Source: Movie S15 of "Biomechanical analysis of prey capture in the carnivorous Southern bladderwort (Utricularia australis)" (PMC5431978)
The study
The authors film underwater suction traps of the aquatic carnivorous plant Utricularia australis together with live water fleas (Ceriodaphnia dubia), a natural prey, and analyse trap and prey movement. Single traps on cut leaf fragments were glued to a hollow needle in a small water-filled cuvette. The trap entrance is closed by a flexible trapdoor with several trigger hairs on its outer surface.

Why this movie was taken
It is an enlarged detail of the entrance region from Movie S10 (recording 10), made to look at the trigger hairs. Side view through a stereo microscope with a cold light source, greyscale, no stain or fluorescent marker; the entrance faces left. The same sequence is shown twice, one after the other: first as filmed, then with contrast and brightness adjusted. An arrow added by the authors marks the place of interest. Recorded at 10,000 frames per second (0.1 ms per frame), played at 5 frames per second. No scale bar or clock is stated.

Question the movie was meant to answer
What, if anything, happens to the trigger hairs while the trap is operating?

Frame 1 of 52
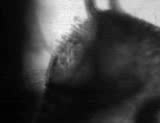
This is the mouth of a Utricularia trap, a water-filled bladder whose wall is only a few cells thick. In bladderworts generally, glands pump water out until the elastic walls bend inward and a flexible, outward-bulged door holds the load. Touching the trigger hairs makes the door buckle inward, with the hairs perhaps acting as levers, although an electrical signal has also been proposed; buckling folds the hairs against the door, and unbuckling at closure unfolds them [PMC4717191].

This trap has already fired. In the wider recording (Movie S10) the door opened about 4 ms before this frame and the water flea had gone in about 2.7 ms before it, so the empty water outside the mouth belongs to the end of a capture. The dark band running from the upper rim down to the threshold, well inside the pale entrance, is most likely the door, seen through the translucent wall and still swung inward. The two strands on the upper rim are probably antenna bases, and the short projections fringing the entrance are probably gland-bearing hairs. A faint, slender edge reaches into the water from the lower end of this fringe, but no trigger hair can be identified, as expected if the hairs lie folded against the open door.

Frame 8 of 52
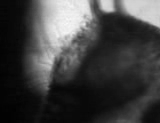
The door is swinging shut. Its dark band sweeps outward from inside the trap and reaches the back of the fringe within 0.4–0.5 ms, erasing the pale gap that had shown the way in was open. The part near the threshold travels farthest, as expected of a door hinged along the upper rim. The entrance itself moves the other way, drifting inward, and the upper part of the fringe shifts more than the antenna bases or the lower lip, so the rim is also changing shape as the door returns.

In the last two or three frames, just after the band arrives, fine threads emerge in the water outside the lower entrance, one pointing almost straight outward. These are probably trigger hairs springing off the door as it regains its outward bulge, since unbuckling is known to unfold them [PMC4717191]. With no prey near the mouth, the hairs are following the door here, not triggering it. Their bases are not resolved.

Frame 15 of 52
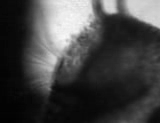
The trigger hairs have most likely unfolded, giving a fan of threads outside a mouth whose door has come back to the rim. The door's dark band stays behind the fringe with no further swing, while the threads become longer and clearer over about 0.7 ms. They converge on the lower entrance; two or three nearly straight ones point outward and a curved pair arches toward the upper side. In bladderworts of this group, usually four stiff hairs stand on the door in stacked pairs [PMC4717191], which is close to this arrangement. An extra line or two could be a neighbouring bristle or a doubled edge.

The lower threads stop sweeping toward the lower lip early in the interval and then hold their course, as hairs would once the door stops changing curvature. The whole entrance still drifts inward. The middle of the fringe draws in beyond that drift and its outline straightens, so the rim is probably still settling around the closed door.

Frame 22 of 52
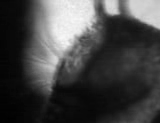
The door is back at the mouth and the trigger hairs stay out, while the entrance as a whole returns from the stroke. Fringe, upper rim and antenna bases drift inward together over this 0.7 ms and more slowly than before, and the door's dark band moves with them instead of across the entrance. In the wider recording (Movie S10) the entrance lurched outward as the trap fired, so this drift is its return, probably part wall elasticity and part rocking on the glued mount.

The fan persists, and its upper curved lines sharpen into a closely spaced pair. Its inner ends stay with the receding mouth, as expected of hairs rooted on the door. The outer parts move less, which would suit long, flexible hairs trailing in still water. Streaks in inflowing water are now unlikely, because the inlet is closed or nearly so.

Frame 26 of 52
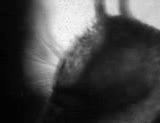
The trap changes little over this 0.4 ms, which fits a door already closed. Its dark band keeps its place behind the fringe, and the fringe, upper rim and antenna bases share a small inward drift without a new dent or bulge. The entrance is close to where it lay before the trap fired, as judged from the wider recording (Movie S10).

The fan still converges on the lower entrance. Its lines look finer in the last two frames, but the whole picture sharpens then, so this is not evidence of more hairs. The straight lines tilt slightly, with no sudden swing or snap: hairs that have finished unfolding stand off the door and settle.

This is the end of the first showing, covering 2.5 ms. It shows the door completing its return, then the hairs appearing outside the mouth, with no hair being drawn in.

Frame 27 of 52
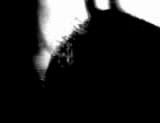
The trap has not reset between these frames: the second, contrast-adjusted showing starts here, returning it to its state at the start of the clip 2.5 ms earlier. Restoring the pressure difference would take a real bladder far longer, about 15–30 minutes of pumping in a close relative [PMC4717191].

The cut gives a before-and-after comparison. The fringe, upper rim and antenna bases all sit farther out here than at the end of the first showing, by broadly similar amounts, so most of the net displacement is the entrance returning after the stroke, with the rim's change of shape a smaller part.

The fringe now resolves into separate short projections rooted along the rim, which supports gland-bearing hairs rather than triggers. No fan is evident outside the lower mouth, as expected while the trigger hairs are still folded on the open door, although clipped contrast could hide faint threads. The same clipping blacks out the inside of the mouth, so the door's inward position can be read only in the first showing.

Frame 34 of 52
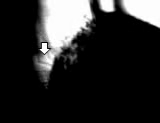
The trigger hairs are probably unfolding from the door as it snaps back to its outward bulge, and the authors' arrow follows this motion. For the first 0.2 ms the entrance mainly drifts inward. By about 0.4 ms the fringe's outline is being pulled in and its projections have blurred, at the moment when the unclipped showing has the door's dark band reaching the rim. At 0.5 ms fine oblique lines cross outside the lower entrance; within the next 0.2 ms they shift toward the lower lip and end as slender, nearly straight lines pointing outward.

Such a quick change of place and angle suits filaments carried by a moving door better than a steady flow pattern. Because the door is already arriving when the hairs appear, and the prey was swallowed before the clip began, the hairs are following reclosure here, not triggering the trap. Their bases and the door are blacked out in this showing, so the link between hair and door rests on timing.

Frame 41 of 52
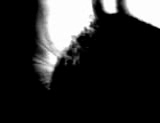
The fast unfolding of the trigger hairs ends here, with the door back at the mouth. For about 0.2 ms the lines outside the lower mouth still shift toward the lower lip and multiply. The authors' arrow follows them down slightly and then disappears about 1 ms into the clip, so the movement it marks is probably finished by then. Within the same 0.3 ms the fringe's middle draws in and its projections sharpen again. After that, fringe and antenna bases mainly drift together, as expected once the door has settled on its threshold.

A second set of curved lines then becomes clear above the first, faint at 1.0 ms and continuous to the mouth by 1.4 ms. They are probably an upper pair of trigger hairs moving into focus or unfolding slightly later. Their place and paired form match two slender lines that stood at this mouth before firing in the wider recording (Movie S10) and could not be made out while the door was open. Nothing shows a hair being swallowed.

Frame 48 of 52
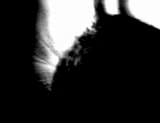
The trap is probably closed and settling, about 2.1 ms into the clip, with its trigger hairs standing out in the water. Over this 0.7 ms the fringe, upper rim and antenna bases drift inward together, the upper parts slightly more than the lower lip, so the entrance tilts a little as it returns from the stroke. Faint pale patches spread behind the fringe, probably because this tilt brings more of the rim's inner surface into the light.

The threads outside the lower mouth keep their places and angles apart from a slight straightening of the upper pair, and the quick swing has not recurred. Stiff hairs rooted on a door that has stopped moving would behave this way. A flow pattern would be expected to fade once the inlet closed, and moving water of uniform composition would be invisible anyway.

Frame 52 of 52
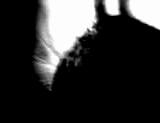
The trap ends the clip, about 2.5 ms in, with its door closed as far as can be told and its trigger hairs extended. Nothing over this last 0.4 ms looks like further door movement. The fringe and antenna bases creep inward only slightly, and the fringe keeps its outline. In other bladderworts the door swings open in about half a millisecond and takes 0.5–300 ms to reclose [PMC4717191]; the last part of that slower return is what this clip recorded.

The upper curved threads hold their course to the mouth. The lower straight ones tilt a little and separate into finer lines, a change small enough to be flexible filaments settling in the water, or contrast noise.

The clip's best answer is that the trigger hairs, hidden while the door is swung in, spring back out as it recloses and then stay out. That is passive movement with the door. How they set off the trap is untested here, because the trigger event came before the clip.

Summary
A bladderwort trap stores elastic energy by pumping out water. In other work, touching the trigger hairs makes the door buckle and swing in, water rushes in, and the door then recloses by unbuckling; the hairs fold against the door as it buckles and unfold as it recloses [PMC4717191]. This movie shows the end of such a capture, 2.5 ms at the entrance, twice (frames 1–26, then 27–52 with higher contrast). In the wider recording it comes from (Movie S10), the door opens about 4 ms before the first frame and the water flea is inside about 2.7 ms before it. At the start, a dark band inside the entrance, most likely the door, is still swung inward and no fan of hairs shows. The band reaches the rim by 0.4–0.5 ms. Fine filaments appear at about 0.5 ms and shift toward the lower lip until about 0.9 ms; a curved pair above them is continuous by about 1.4 ms. The fan persists to 2.5 ms while the entrance drifts inward, back toward its position before firing. This fits reclosure with unfolding of the trigger hairs.

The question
The movie answers in large part. The trigger hairs, out of sight while the door is open, spring out and swing toward the lower lip within about half a millisecond as the door recloses, then stay extended. The swing is clearest in frames 32–36, where the authors' arrow follows it (frames 6–10 in the first showing). The door's return is visible only in frames 1–6. Comparing frame 1 with 15, or 27 with 41, shows the change. In Movie S10 the filaments still stand there at the end of the recording, about 8 ms after this clip ends, so they are not a passing flow pattern. The hairs appear just as the door arrives and after the prey has gone in, so here they move with the door. Their bases are not resolved, so their identity rests on position, number and timing, and the movie says nothing about how touch triggers the trap.

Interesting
First, the fan has about four or five lines, close to the four hairs in stacked pairs usual in this group. The upper pair becomes clear several tenths of a millisecond after the lower lines. Either the door unbuckles in order, with hairs released one level at a time, or the upper pair only comes into focus later; I cannot tell. A front view at higher speed, with the hairs counted by electron microscopy, would decide.

Second, in Movie S10 the door's return takes roughly 3 ms and speeds up just before it reaches the rim, at the start of this clip. The final jump could be the shell snapping back through its curvature inversion, or the door being freed as inflow fades. I am fairly sure of the speed-up but not its cause. Tracking the door together with tracer particles would separate the two.

Third, the entrance drifts inward throughout, undoing an outward lurch made when the trap fired. This could be reaction to the inflow, wall recoil or rocking on the glued mount. The lurch and return are clear, their cause is not; filming stiffly and loosely held traps with markers on wall and mount would test it.

